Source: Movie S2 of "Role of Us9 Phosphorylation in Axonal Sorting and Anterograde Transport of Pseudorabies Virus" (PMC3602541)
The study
The authors mutate two serines (S51 and S53) that are phosphorylated in the viral membrane protein Us9, and test in cultured neurons what this does to virus transport in axons and to spread of infection.

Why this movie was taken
It is one of three live movies, each of a different serine mutant. Dissociated rat superior cervical ganglion neurons were infected with PRV 455, in which serine 51 of Us9 is changed to alanine, and filmed about 8 h post-infection on an epifluorescence microscope. Green is GFP-Us9 S51A; red is mRFP-Vp26, a capsid protein. The paper counts puncta carrying both colours as mature virions. Panels, left to right: merge ("All"), red ("TRITC"), green ("GFP"). Anterograde (away from the cell body) is to the right, according to the legend. Exposure 300 ms per channel; the printed clock runs from 0.03 to 2.98 min, so roughly 0.5 s per frame. Scale bar 10 µm.

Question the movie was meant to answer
With Us9 lacking serine 51, do capsid and Us9 puncta move along axons, and if so in which direction and how often?

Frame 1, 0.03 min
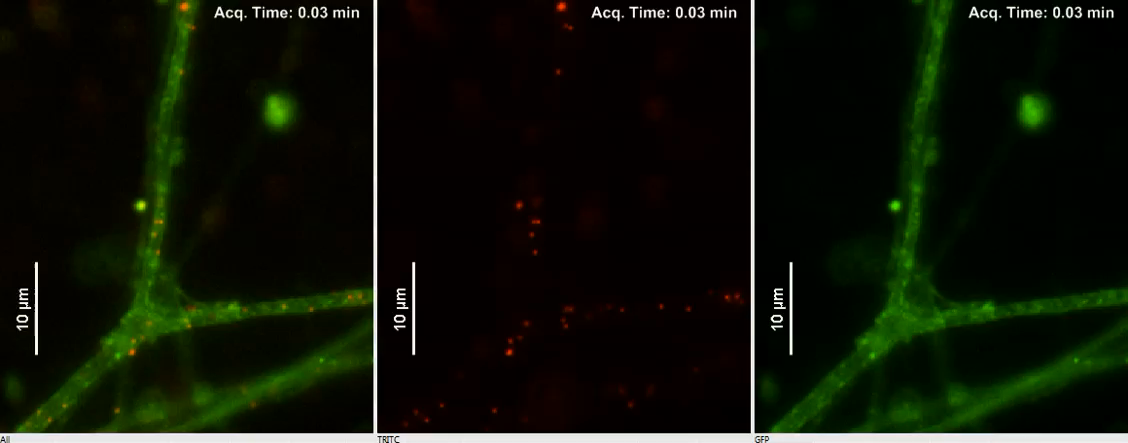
These are axons of infected sympathetic neurons, gathered into bundles that meet at a branch point, with the cell bodies out of view. In PRV infection generally, new capsids leave the nucleus and acquire their envelope at Golgi-derived membranes. The finished virion then rides inside a transport vesicle, and Us9 in the vesicle membrane helps recruit the kinesin KIF1A, which carries it into the axon and outward along microtubules. Us9 is therefore central to axonal sorting, and the experiment asks whether it still works when serine 51 cannot be phosphorylated.

By about 8 h, Us9 S51A has already entered these axons: GFP-Us9 lines the bundles continuously, probably in axonal membranes, with brighter puncta that may be vesicles. Capsids are there too, since discrete mRFP-Vp26 puncta are strung along the bundles and cluster around the junction. They are probably progeny that passed the sorting step, although incoming capsids cannot be excluded from one image. Some capsid puncta seem to coincide with Us9, but the strong axonal Us9 background makes true co-transport hard to judge until the two signals move together. The larger rounded Us9-rich bodies may be axonal swellings or debris. Direction and frequency of transport remain open, because a single frame cannot separate moving particles from stalled ones.

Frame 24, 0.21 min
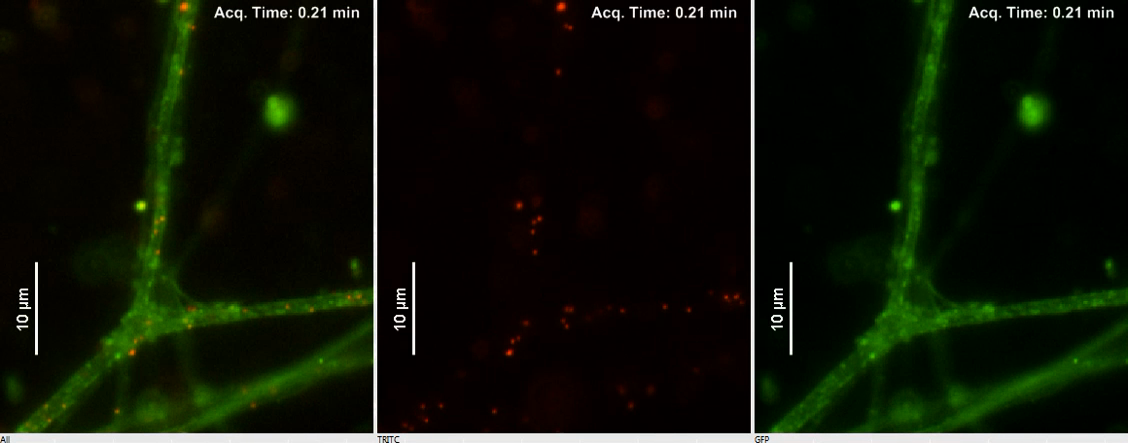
Us9-bearing vesicles are already running outward in these axons while most capsids stay parked. In the right-hand branch a GFP-Us9 S51A punctum advances about 6 µm in the anterograde direction over 11 s, in steps of roughly 1.5 to 2.5 µm between views, reaching about 0.9 µm/s. No moving mRFP-Vp26 spot goes with it, so it is probably a vesicle or a light particle without a capsid; PRV light particles have been found in axons in other work [PMC6950448]. A slower Us9 punctum far out in the bundle above the junction moves about 3 µm away from the junction.

Nearly every capsid stays within a fraction of a micrometre of its starting place. PRV with normal Us9 moves almost only anterogradely in axons, at up to about 6 µm/s [PMC7010296], so a sustained capsid run should have been obvious. A few capsids creep: one in the right-hand branch steps about 0.4 µm anterograde, and one of a close pair above the junction separates slightly from its neighbour. Such short moves could be brief motor engagement or slack in a tether.

The axons were therefore competent for outward transport without serine 51, and the capsid pauses are selective rather than a general block. The view is renewed only about every 3 s, so very fast runs could be missed.

The Us9-rich body that appears beside the right-hand branch lies outside the axons and is probably drifting debris.

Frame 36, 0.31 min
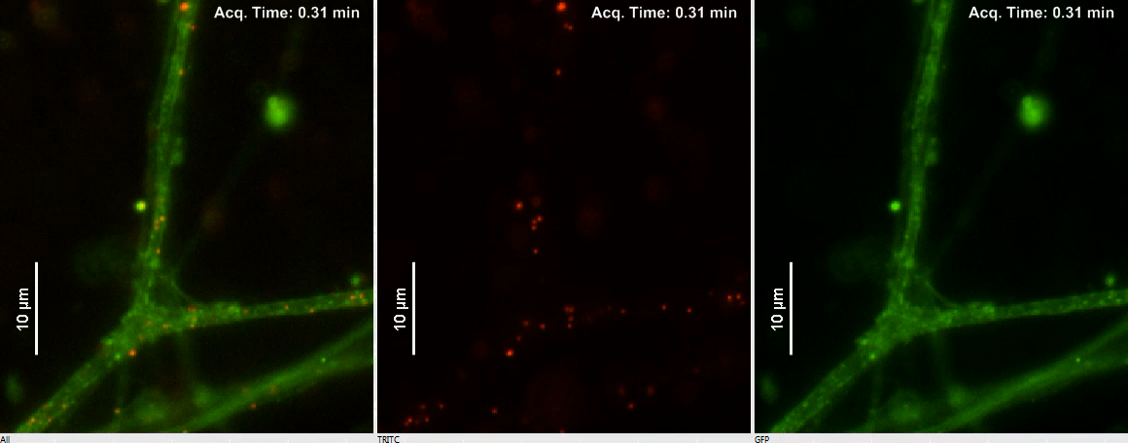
One capsid has left the parked group on the cell-body side of the junction and is running anterograde across it. Its mRFP-Vp26 punctum goes about 2.6 µm in the first 3 s and another 1.1 µm in the next, about 0.9 and then 0.4 µm/s, heading for the right-hand branch; its old place is empty as it reappears farther on, and the aligned positions make a focus change unlikely. A GFP-Us9 S51A spot moves with it, about half a micrometre ahead. That lead fits a particle that keeps moving between the two channel exposures, so capsid and Us9 probably share one carrier, as a mature virion would. This is the first candidate virion, and the speed fits a kinesin-driven run slowed by the crowded junction.

At the entrance to the right-hand branch, one of the resting capsids also steps forward by nearly a micrometre.

Above the junction, a third capsid moves about half a micrometre away from the junction and comes up against the nearer member of the separated pair. A loose tether or a brief motor pull could do this. Nearly all other capsids remain in place.

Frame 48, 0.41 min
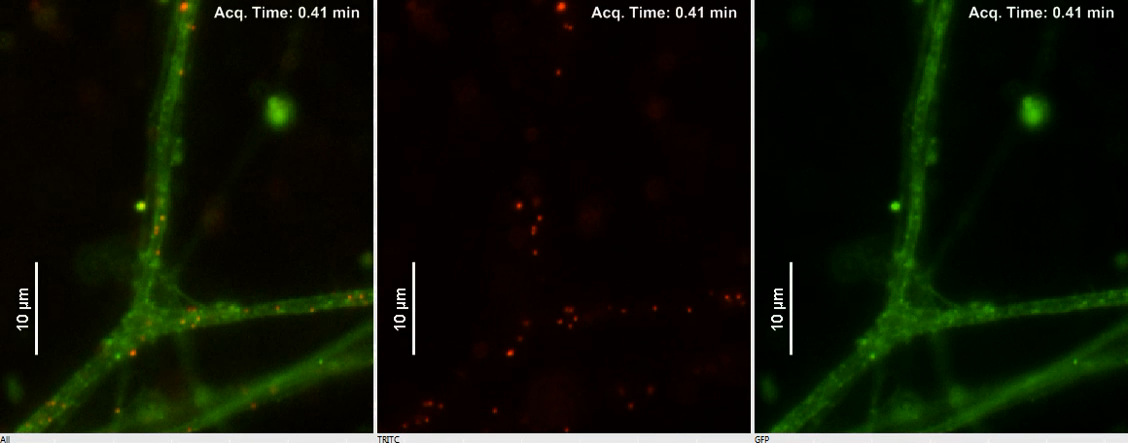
Two capsids are now travelling anterograde. The candidate virion keeps crossing the junction toward the right-hand branch, about 1.3 µm and then 0.7 µm in two successive steps, an average of 0.35 µm/s. GFP-Us9 S51A again lies just ahead of the capsid, which strengthens the case for one shared carrier. On the cell-body side a second mRFP-Vp26 punctum, farther back in the bundle, advances about 1 µm and then 2 µm toward the junction, averaging 0.5 µm/s. Stepwise progress with uneven step lengths fits a kinesin-driven cargo that pauses briefly, perhaps at obstacles in the bundle.

A capsid well along the right-hand branch shifts about 1.2 µm the other way, toward the junction, in two steps. This is the first apparent retrograde movement, perhaps dynein-driven, although it is short. A capsid at the entrance to that branch edges a few tenths of a micrometre forward. Most others remain nearly stationary, so the runs are made by single particles among parked neighbours.

The Us9-rich body beside the branch drifts away and out of focus, supporting its reading as free debris.

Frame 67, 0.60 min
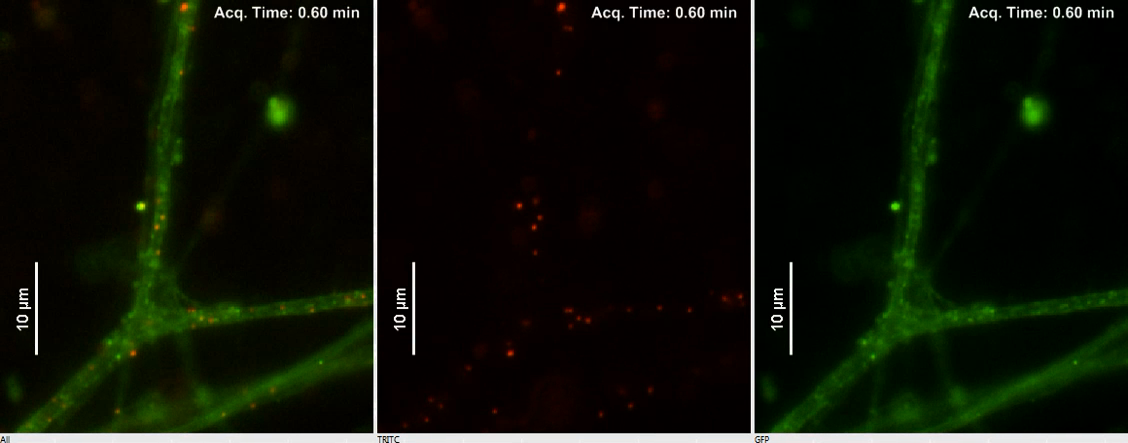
Sustained anterograde capsid transport is under way in three places, all step by step between 3 s views. The candidate virion moves about 3 µm into the right-hand branch, at roughly 0.3 µm/s, still with a GFP-Us9 S51A spot at or just ahead of it. It passes very close to the slow capsid at the branch entrance, so which of the two leads afterwards is the likeliest reading rather than certain. On the cell-body side the second runner covers nearly 6 µm toward the junction, at about 0.5 µm/s. In the lower axons a third mRFP-Vp26 punctum enters from the cell-body side and runs about 4 µm anterograde before slowing, probably with Us9 beside it.

These runs point to processive kinesin transport with frequent slowing. They are slower than the fastest PRV runs reported with normal Us9, but the coarse sampling averages moves and pauses together.

Above the junction, two close capsids merge into one bright spot, while a capsid about 3 µm farther out sharpens in place as it comes into better focus. A Us9 punctum in the same bundle creeps outward. Most other capsids remain parked, so motor engagement is intermittent. Without a wild-type comparison, that cannot be attributed to S51A.

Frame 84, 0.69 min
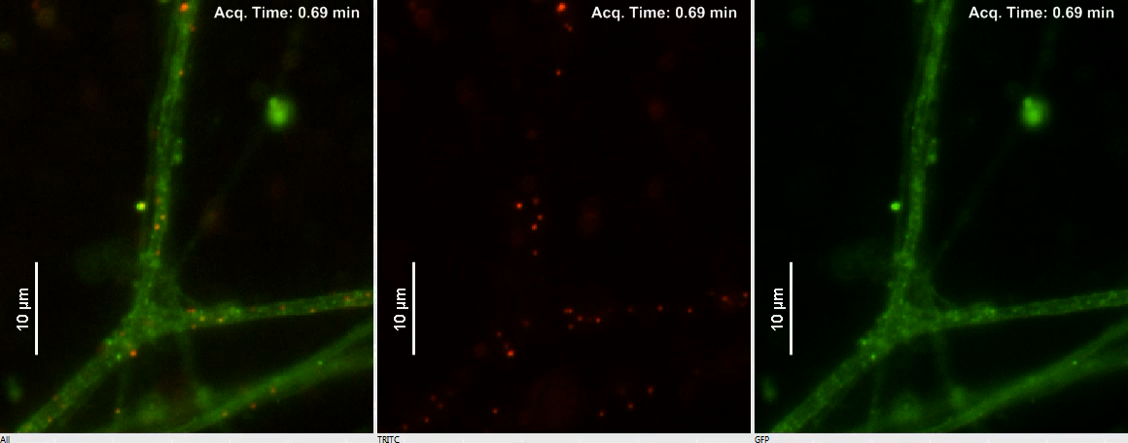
The runner on the cell-body side speeds up as it nears the junction. Its mRFP-Vp26 punctum advances in two successive steps of about 2.5 µm, 5 µm in 6 s, or nearly 0.9 µm/s, which fits kinesin-driven transport. It has now covered about 14 µm since it could first be followed, at an average of 0.6 µm/s, always toward the junction; this is the longest anterograde capsid run so far. A GFP-Us9 S51A spot tends to lie about half a micrometre ahead of it along the run, so this capsid too is probably carried in a Us9-bearing vesicle, although the match is not clear in every view.

In the right-hand branch, the candidate virion advances about 1 µm more, mostly in the first 3 s, then nearly stalls. Its mRFP-Vp26 and Us9 signals come together as it slows, as expected if the earlier offset came from movement between the two exposures.

The capsid that ran in the lower axons has stopped. Most neighbouring capsids stay parked. Anterograde transport with Us9 aboard is therefore possible without serine 51, but its frequency relative to wild type remains unknown.

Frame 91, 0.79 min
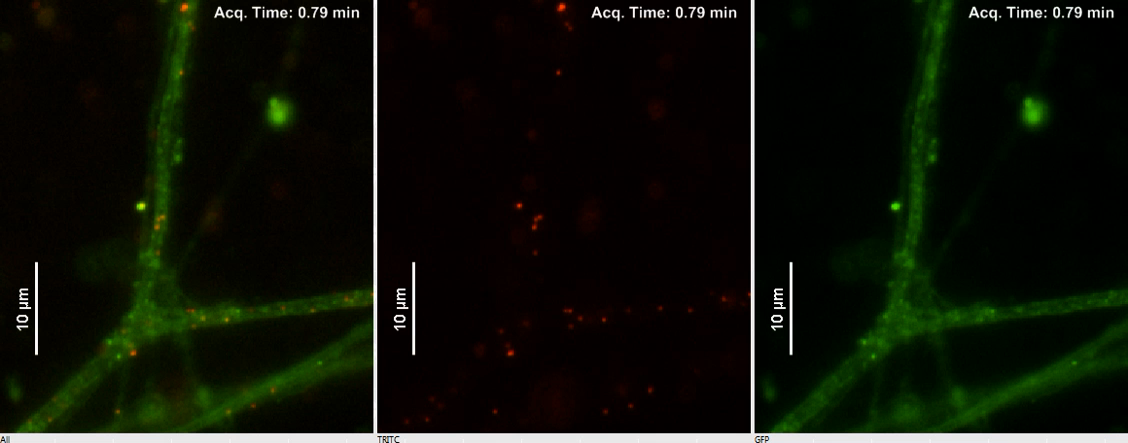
Transport reverses for one capsid above the junction. An mRFP-Vp26 punctum that had been parked there since the start comes about 2 µm toward the junction in two successive steps, 1.2 and 0.8 µm, and ends almost against its parked neighbours. Us9 puncta in this bundle have been moving away from the junction, so this is probably a retrograde move, perhaps dynein-driven; an elastic link pulling it back cannot be excluded. At about 0.35 µm/s it is slow for an unhindered motor.

On the cell-body side, the long-distance runner reaches the edge of the junction, makes one last short step of about 0.5 µm and stops. In the right-hand branch, the candidate virion creeps another 0.6 µm anterograde, in two small steps. Its capsid and Us9 S51A signals now coincide, further supporting a shared carrier, although its motion is far slower than a kinesin run. Both runners losing speed near the branch point suggests that crowding or a change of microtubule track slows them there. Most other capsids stay parked.

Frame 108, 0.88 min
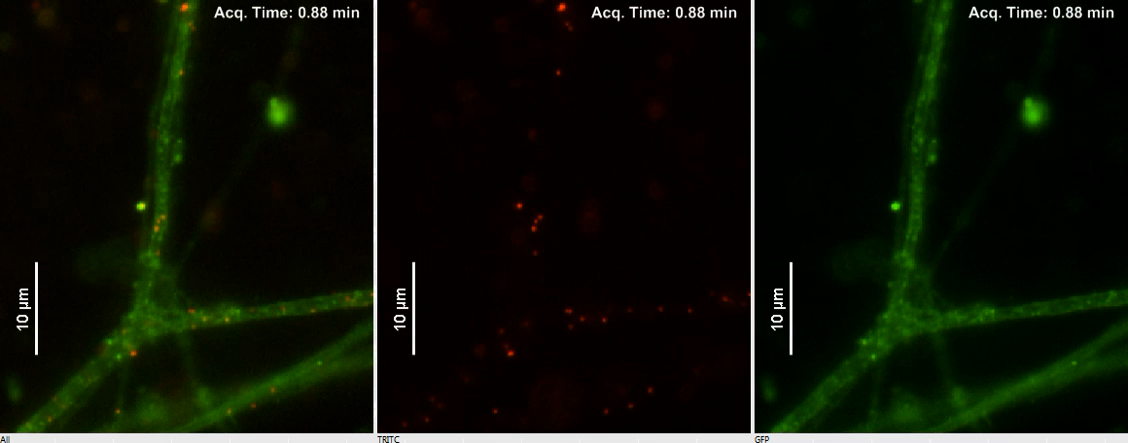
Capsid transport has lapsed into a pause, but Us9 vesicles are still being carried. For about 5 s, nearly every mRFP-Vp26 punctum in the bundles, at the junction and on the cell-body side holds its place, and no new capsid run begins. Over the same seconds a GFP-Us9 S51A punctum in the bundle above the junction runs about 3 µm outward, roughly 0.5 µm/s, with no capsid signal moving beside it. The motors and tracks in that bundle therefore work, and the parked capsids there are not held by a general failure of transport.

The candidate virion in the right-hand branch has stopped, with its capsid and Us9 signals still overlapping. The shared carrier thus looks parked, perhaps because its motors have disengaged or it has met an obstacle.

Above the junction, the capsid that had come back now sits among its parked neighbours, shifting by perhaps 0.2 µm at most. That fits the end of its return, but a move this small is close to the measurement limit.

The pattern so far is bouts of movement separated by rests. A quiet spell this short says nothing specific about losing serine 51.

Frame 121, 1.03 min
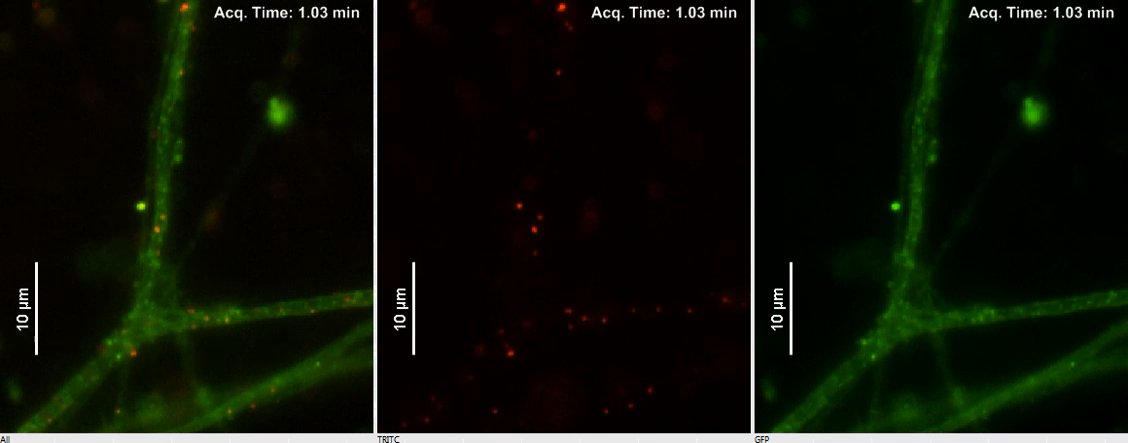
The capsid pause persists, while Us9 traffic above the junction continues. The GFP-Us9 S51A punctum that had been running outward in that bundle goes another 3 µm, in two steps of about 1.5 µm, then halts, still with no capsid signal travelling with it.

The capsid that had come back toward the junction moves once more: within the first 3 s its mRFP-Vp26 spot shifts about 0.6 µm the same way and merges with a parked neighbour, leaving one brighter punctum. The two are now closer than the microscope can resolve, which need not mean they share a vesicle. Its direction is opposite to the Us9 puncta in the same bundle, so dynein is a reasonable guess, with an elastic link as the alternative.

In the right-hand branch, the candidate virion holds still within error, and the slow capsid behind it creeps about 0.3 µm anterograde. Nearly all other capsids stay in place over these 9 s. Prolonged stalling is thus the common state of capsids here, even where Us9 vesicles move freely, although its link to serine 51 remains untested.

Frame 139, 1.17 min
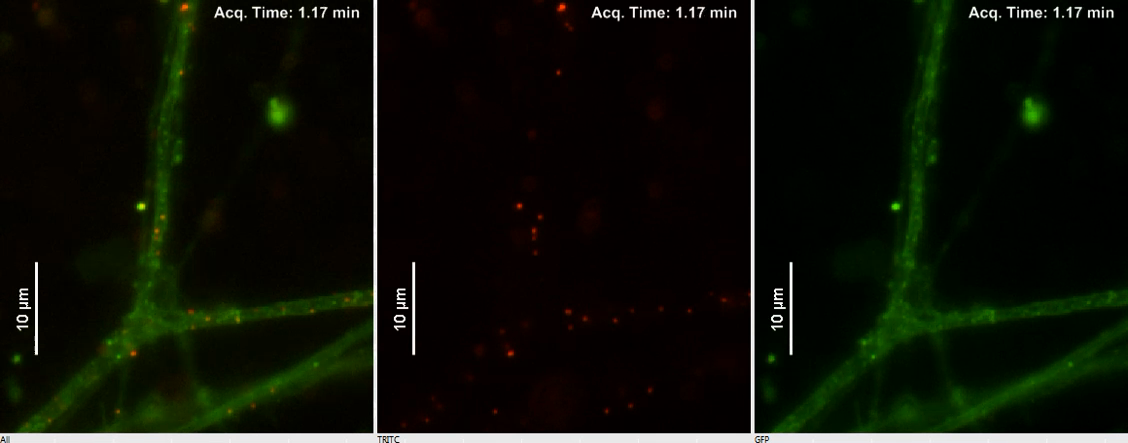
The pause is partly breaking: the candidate virion in the right-hand branch has resumed anterograde movement. Its mRFP-Vp26 spot barely moves for the first 3 s, then advances in two successive steps, roughly 0.7 and 0.5 µm. The GFP-Us9 S51A spot moves with it, dimming at the old resting place and brightening at the new one, which is good evidence for a shared carrier. At about 0.2 µm/s while moving, the carrier is slow for continuous kinesin transport, so each step may average a short motor burst with a stall.

Above the junction, a second Us9 punctum runs about 3 µm outward through the group of parked capsids' bundle, without a capsid of its own. Outward Us9 traffic there is therefore repeated, which suggests that away from the junction is the anterograde direction in this bundle too.

The merged capsids above the junction come apart again. The spot elongates, then resolves into two about 0.7 µm apart along the axon, the new one on the junction side. Either the returning capsid has slipped past its neighbour or the neighbour itself has been released, so they were probably separate particles that met. Most other capsids remain parked.

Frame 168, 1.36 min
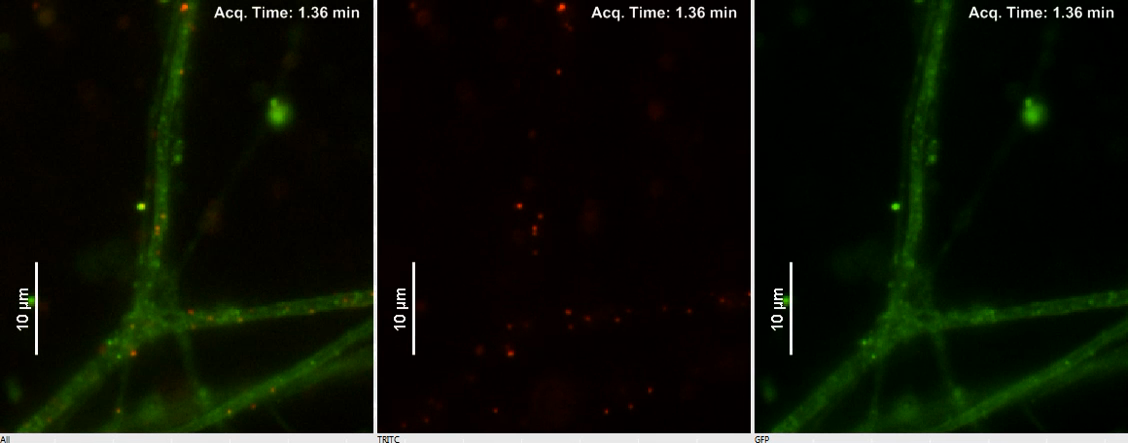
Capsid transport has fallen back to near stillness, so the candidate virion's restart was another brief bout. In the right-hand branch its capsid signal, still overlapping Us9 S51A, advances by no more than about 0.2 µm over these 11 s, which is within error. The shared carrier is therefore parked again.

The long-distance runner that had stopped at the cell-body edge of the junction starts moving again. It holds still for about 6 s, then steps roughly 0.7 µm into the junction within 3 s and a further 0.3 µm, as a short kinesin burst might produce. A GFP-Us9 S51A spot shifts with it to the same positions, so this capsid also appears to ride a Us9-bearing carrier. Farther back, two faint capsids fade from view, either by leaving or by defocusing.

Above the junction, the separated pair stays close together without travelling on, as expected for two neighbouring, loosely held particles.

A Us9-rich particle wanders erratically outside the axons, probably by diffusion. It appears to carry a displaced mRFP signal, as expected if the channels are taken in turn, so a small offset between capsid and Us9 on a moving particle does not argue against co-transport.

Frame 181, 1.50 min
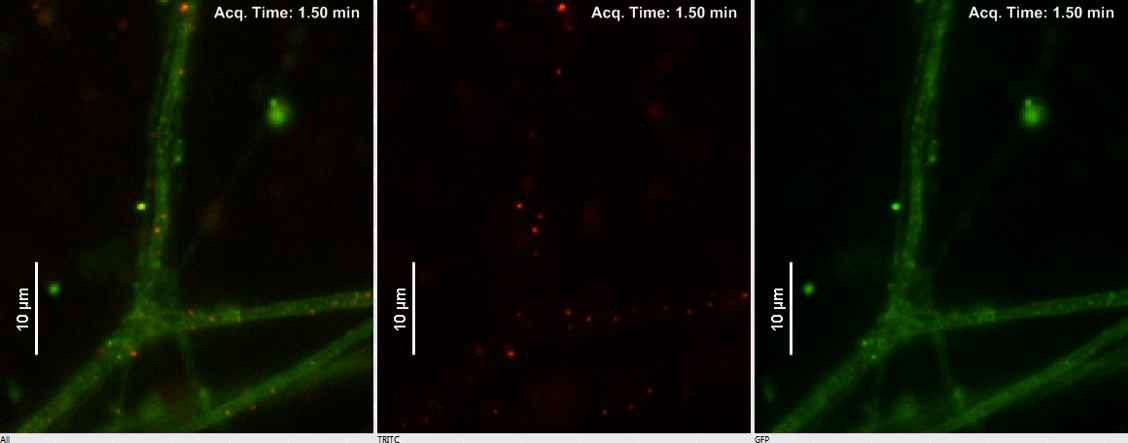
The capsid at the cell-body side of the junction continues through it, with three steps that lengthen from about 0.2 to 0.4 to 1 µm, totalling roughly 1.6 µm in 8-9 s. Three aligned steps make motor transport more convincing than a single hop did. A GFP-Us9 S51A spot coincides with the capsid at the start of the interval and less clearly as it speeds up, so capsid and Us9 are probably in one carrier. Its course leads toward the base of the upper bundle rather than the right-hand branch, so the junction is where virions are divided between axons. The average of 0.2 µm/s is well below a free kinesin run, so short bursts broken by stalls, or drag in the crowded junction, are likely.

Far along the right-hand branch, one capsid steps about 1.4 µm toward the junction over three successive views. It can be followed all the way, so this is the clearest retrograde move in this branch so far, perhaps dynein-driven.

The candidate virion stays parked. Above the junction, the close pair merges again within the first 3 s, supporting two loosely held particles jostling in a confined stretch of axon rather than transport.

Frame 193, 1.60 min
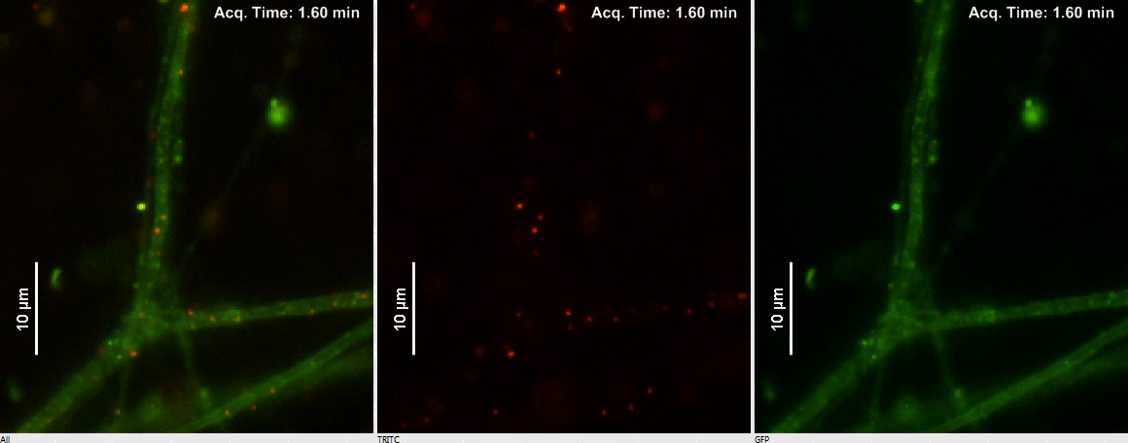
Capsid transport is paused again throughout these axons. The mRFP-Vp26 punctum on the cell-body side, which had been advancing toward the junction, holds its place for the whole 6 s, so its recent acceleration did not become a sustained run. The candidate virion in the right-hand branch and the merged pair above the junction also stay parked. At the distal end of the branch one capsid may shift about 0.3 µm back, which is within error.

Two Us9 S51A puncta just before the junction, without matching capsid signal, are equally still. They are probably Us9-bearing vesicles or capsid-free light particles, so stalling is not confined to capsid-carrying cargo; a shared cause such as disengaged motors or local crowding is possible.

Outside the axons, the wandering Us9-rich particle finally smears into a streak of 1-2 µm. If that reflects movement within one 300 ms exposure, it is faster than kinesin and fits diffusion or fluid flow.

